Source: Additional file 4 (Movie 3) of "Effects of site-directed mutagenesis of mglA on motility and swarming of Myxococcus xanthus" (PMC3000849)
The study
The authors change single residues of MglA, a small Ras-like GTPase of the rod-shaped soil bacterium Myxococcus xanthus, and test the mutants for gliding, swarming and development. M. xanthus glides by two systems, A-motility (individual cells) and S-motility (type IV pili, normally needing close cell contact).

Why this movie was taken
It shows strain MxH2410, a ΔmglBA deletion strain given back mglB and mglA carrying T26N, a change in the GTP-binding P-loop modelled on a Ras mutant. Cells settled on a slide are covered with 0.5% methylcellulose in half-strength CTPM medium; methylcellulose substitutes for cell contact, so S-motility can be followed in separate cells. Single panel, greyscale light microscopy, no fluorescent marker described; cells are dark. Methods: 200× magnification, one image per 30 s for 30 min (61 time points); this file has 37 frames, so its exact timing is uncertain. No scale bar or clock is visible.

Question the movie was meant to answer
Do cells of this strain move in methylcellulose, and if so, how?

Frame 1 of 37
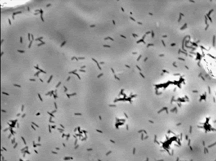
Myxococcus xanthus cells have settled on the glass mostly as single rods, small loose groups and a few dense clumps, so many are far enough apart to be followed individually. A wild-type cell glides with two engines. The A-system drives single cells through adhesion complexes coupled to the surface, while the S-system extends type IV pili from the leading pole, attaches them and retracts them to pull the cell forward. In other work, GTP-bound MglA marks the leading pole and is needed for productive movement by both systems, and MglB, its GTPase-activating partner, helps keep the poles different so that the cell can travel and reverse. Here MglA carries T26N in the GTP-binding loop, which might hinder nucleotide binding and leave the switch inactive.

Methylcellulose replaces the cell contact that S-motility usually needs, so the test is whether these rods travel, and whether they make sustained runs, reverse or merely jiggle. The separated rods point in many directions with no shared alignment, while the darkest clumps are cells piled or stuck together. A few compact dark spots are probably rods tipped up on one pole. One still image cannot show whether any cell is moving.

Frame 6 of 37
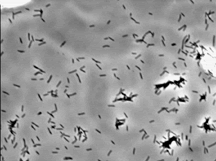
The mutant cells are active but travel little: many rods swing about one end or turn on the spot, while their centres mostly stay within about a body length. One isolated rod above the largest clump turns upright, tips over to nearly horizontal, then tilts again, so it changes heading repeatedly instead of completing a run. A lone rod near the upper edge shortens and darkens, as if tipping up on one pole, and slips sideways by about its own length. Neighbours turn in different directions, which argues against bulk flow.

Type IV pili tugging briefly from one or both poles could cause this, as could rods held at one pole and buffeted by thermal motion; pili are not visible here. Thermal motion alone looks less likely, because in this study's movie of a strain lacking both motility systems the rods barely turn or shift, although firmer sticking could also hold those cells still. In other work, cells lacking MglA still put out pili sporadically at both poles but do not travel on carboxymethylcellulose-coated glass (PMC7668184). A failure of T26N to sustain a leading pole would fit that, but reversals cannot be identified here.

The dense clumps keep their shape, although rods at some edges shift. Near the largest clump, a compact dark spot opens into rods lying flat, supporting the idea that some spots were tipped-up cells.

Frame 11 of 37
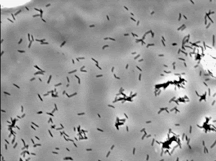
The mutant cells still make mostly short, local moves, but one isolated rod near the upper edge now travels. It turns into line with its path and creeps forward along its long axis by about a body length over five frames, pausing only at the last step, as expected if one pole is leading, though slowly. A rod beside the small compact clump pivots and ends with one pole against it, and the loose rods above the largest clump repeatedly rearrange.

Movement along the cell's own axis fits pulling or gliding better than thermal wobble or slipping between sticking points, which would push a rod in any direction. If a motor is acting, MglA T26N is probably failing to keep one pole in charge in most cells, not in all.

Contacts are also loose: two rods joined at an angle near the upper edge separate, while a nearby V-shaped pair closes until its rods lie side by side. Many other single rods stay still, which again argues against flow, and the large clumps hold together. One compact dark spot persists throughout; if it is a standing cell, it can hold that posture for many frames.

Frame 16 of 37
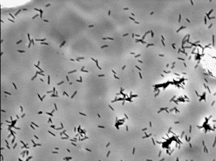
Most mutant cells still spend their motion on turning and swapping partners. One short rod beside a loose pair swings from nearly upright to nearly flat over three frames while staying in place. An end-to-end pair below it folds stepwise into a tight V, as if hinged at the shared poles. These may be unseparated sisters or cells stuck by pili or matrix; the frames cannot tell.

Two rods do make slow headway. The isolated rod near the upper edge rocks from side to side but also advances about another body length in the same direction, along its long axis. The rod that parted from the bent pair farther along that edge moves away by most of a body length, also end-on. Wobble explains the rocking, but not progress along the axis in two separate cells, so some residual motor activity is probable.

Other contacts change abruptly: a bundled group at the left opens into a branched chain between two frames, then holds that shape, while a bent group to its lower right comes apart. The compact spot beside the upper-right tangle opens into two rods, so it was probably overlapping or tipped cells. Many neighbours and all the dense clumps stay put.

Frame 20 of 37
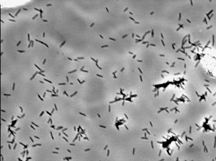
Most mutant cells are still pivoting and exchanging contacts. One rod frees itself from the branched chain at the left, lands about a body length away, then turns more upright without going further, so release did not lead to a run. Nearby, a parallel group rearranges abruptly: two rods become an end-to-end chain that then holds, while a third is set free and stands apart.

The slow traveller near the upper edge continues for about half a body length along its axis. Since frame 6 it has covered about two body lengths on one heading, so at least one mutant cell can keep the same pole in front, at a creeping pace.

Other turns are gradual and one-way. A rod below the new chain swings from upright to nearly flat around its lower pole. Thermal wobble about a stuck pole would more often swing back, but viscous methylcellulose could slow it into a drift, so pilus pulling is only possible in this case. A V-shaped pair turns while its poles stay together, suggesting a firm link.

A compact dark spot at the left opens into a rod, so even a long-lasting spot can be a tipped cell. The dense clumps persist.

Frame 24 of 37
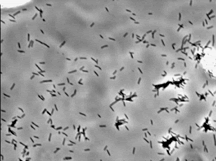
The mutant cells are still making and breaking contacts with little travel, and the slow traveller near the upper edge now pauses. An end-to-end chain left of centre comes apart between two frames: its lower rod stays nearby and turns flatter, while a separate rod just below turns steadily steeper within about a body length. At the four-armed central clump, an outer rod and a neighbouring single rod swing until their ends meet and form an elbow, so even anchored clumps have mobile edges.

A V-shaped pair rotates and now opens sideways with its poles still joined, again suggesting a firm link. Above the central clump, two separate rods meet in one step and stay together.

The rods freed earlier from the upper-left parallel group and from the bent pair near the upper edge each creep about a third to half a body length farther from their former partners. Motion that is slow, interrupted and resumed would fit MglA T26N giving only weak or occasional drive from one pole. By contrast, a rod beside the branched chain drops from upright to flat without leaving its spot, which passive pivoting could also explain. Many neighbours and the clump cores remain fixed.

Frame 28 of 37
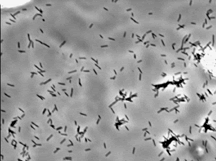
The mutant cells are still trading contacts and pivoting, with only slow creeping beyond that. A lone rod above the lowest dense clump tilts progressively over three frames, then flips back near its starting angle in one step, staying within about a body length. A rod tethered at a pole could drift and swing back passively, although brief pilus pulls in opposing directions could do the same; its gradual turn alone is therefore not evidence for pulling.

The rod that left the bent pair near the upper edge moves on by more than a third of its length, end-on, and now lies over a body length from its old partner, so release can lead to slow departure. A short rod under the loose bundle slips downward, bridges to the branched trio and stays joined. Another emerges beneath the long clump and stops just outside it. Left of the compact clump, two separate rods swing together in one step.

The hinged V-shaped pair closes into a tight bundle, still linked. Clump cores hold. All this fits MglA T26N failing to support effective directed movement in most cells, while a few keep a weak drive.

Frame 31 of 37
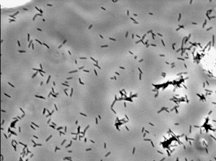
The mutant cells keep pivoting and exchanging contacts. The lone rod above the lowest dense clump that had flipped back stays steep for three frames, then drops most of the way to flat in one step without leaving. A second single rod nearby rocks: it flattens, tilts again and returns to nearly flat, one step each way, over a small distance. Rocking on the spot suits a loosely held rod wobbling passively, though alternating pilus pulls are not excluded. More change than usual separates frames 30 and 31, as if a frame were missing, so the last of these steps may be less abrupt than it looks.

Two end-to-end pairs left of centre come apart. One looked like a single long rod before resolving into two short ones with a gap. Its upper part had been darker than its lower end, so these are perhaps two overlapping cells sliding apart, although sisters finishing separation remain possible. The upper-left branched trio also opens, yet the released cells stay beside their partners. By contrast, two rods left of the lowest clump meet at their ends in one step and stay joined as an elbow.

Clump cores remain fixed. The traveller near the upper edge, after its pause, has turned and creeps about half its length along the new heading, so its drive persists even as its direction changes.

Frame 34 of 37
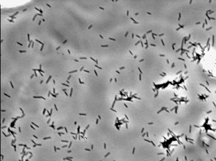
Most mutant cells are still hinging, swapping contacts and turning in place, while a few creep on. The largest displacement is a single rod below the upper-left group, one set free earlier from the parallel group beneath it: in one step it turns from flat to steep and shifts most of a body length toward the upper group, then creeps on the same way. It is now about two body lengths from where it was released. That jump-then-creep fits a brief pilus pull, though a slip from a sticking point could start it. The rod that left the bent pair near the upper edge also moves more than half a body length, end-on and still away from its old partner.

Two end-to-end pairs behave differently. One folds progressively into an elbow without parting, while the overlapping pair farther down lengthens into a bent chain, as if its rods slid or swung apart with their ends still touching. The elbow left of the lowest clump straightens, so such joints bend both ways. At the branched chain a rod swings out and detaches, but stays alongside. Several isolated rods turn gradually by large angles in place, which passive pivoting in viscous medium could also explain.

Clump cores hold. Contacts loosen and force acts locally; direction persists in only a few cells and slowly, as expected if MglA T26N rarely sustains a leading pole.

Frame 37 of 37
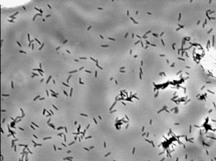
Most mutant cells end as they began, pivoting and trading contacts. The bent end-to-end chain left of centre arches the other way for two steps, then splits, yet both rods stay beside each other; the folded elbow above it also parts. Two separate rods above the central clump meet as a V and settle side by side, while the rod above a nearby chain swings into line with it. A flat rod in the lower-left group turns steep over two steps and docks beneath its neighbours. Clump cores remain fixed.

The rod creeping toward the upper-left group reaches the standing cell beside it and overlaps it; in the last step a rod lies about a body length beyond, while the standing cell remains. If this is the same rod, it has gone about three body lengths since its release, as has the traveller near the upper edge since frame 1.

So in methylcellulose these cells keep only feeble, occasional movement. In the study's other movies wild-type rods move far more per frame, the ΔmglBA deletion moves somewhat more, and cells lacking both motility systems scarcely stir. Weak or uncoordinated pilus pulls are therefore the likelier source, though not shown. T26N, which should disturb nucleotide and magnesium binding, might leave MglA inactive or destabilise it; measuring MglA levels would distinguish these, the movie cannot.

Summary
Myxococcus xanthus normally glides with two engines, and GTP-bound MglA helps give both a leading pole. In this strain MglA carries T26N, and methylcellulose stands in for the cell contact that S-motility usually needs. Through all 37 frames most rods stayed restless but local: they pivoted about one end, rocked, hinged in pairs and swapped neighbours. A few did travel, slowly. One rod near the upper edge covered about two body lengths along its own axis in frames 6-20, paused, turned and crept on, about three in all. A rod freed from a bent pair near that edge (frames 8-11) moved about two body lengths away, also end-on, and one freed by frame 18 at the upper left moved two to three. Clump cores and some single rods held position throughout, while neighbours turned in different directions, arguing against bulk flow. The interval between frames is uncertain (if 37 frames span 30 min, about 50 s each) and looks longer between frames 30 and 31, so I give no speeds.

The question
Mostly answered. The cells move, but very poorly. Of 89 tracks of separated rods lasting at least 15 frames, 80 ended less than a body length from their start and three ended two or more away. A typical rod shifts about 5% of a body length per frame, against roughly 40% for wild type and 13% for ΔmglBA in the study's other movies, if frame intervals match. T26N therefore does not restore effective, directed S-motility here, and this field is no more motile than the deletion. How the cells move is less certain. Cells lacking both motility systems barely turn or shift, so thermal wobble alone is an unlikely cause, unless those cells simply stick harder. Travel along the cell axis also points to a motor. In other work, cells without MglA still assemble pili sporadically at both poles (PMC7668184) and probably still retract them (PMC7519303), so weak, uncoordinated pilus pulls fit best; residual A-motility is not excluded. Reversals cannot be identified, because poles are unmarked. The movie cannot tell inactive MglA from missing MglA.

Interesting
First, a few rods creep along their long axis in one direction for many frames (frames 6-20, 11-34), while neighbours only pivot. Some cells may keep one working pole without active MglA. The travel is well supported, its cause is not. Faster imaging of this strain with and without pilA or the retraction motor pilT, with labelled pili, would test it.

Second, some pairs stay joined at their ends while bending, and one apparent long rod resolved into two (frames 16, 24, 31). They could be sisters slow to separate, cells stuck by pili or matrix, or, for the long rod, overlapping cells sliding apart. I am moderately sure of the hinging and unsure of the link. Membrane dye and lineage tracking through division would test it.

Third, some compact spots open into rods (frames 6, 20), so cells probably stand on one pole, although overlapping cells could explain others. In other work, M. xanthus cells in methylcellulose stand up when attached by the tips of their pili (PMC4731782), so standing may mean that this strain still makes some pili. I am fairly confident of standing for isolated spots, not of its cause. Three-dimensional imaging with labelled pili, compared with wild type and ΔmglBA, would show whether T26N changes it.

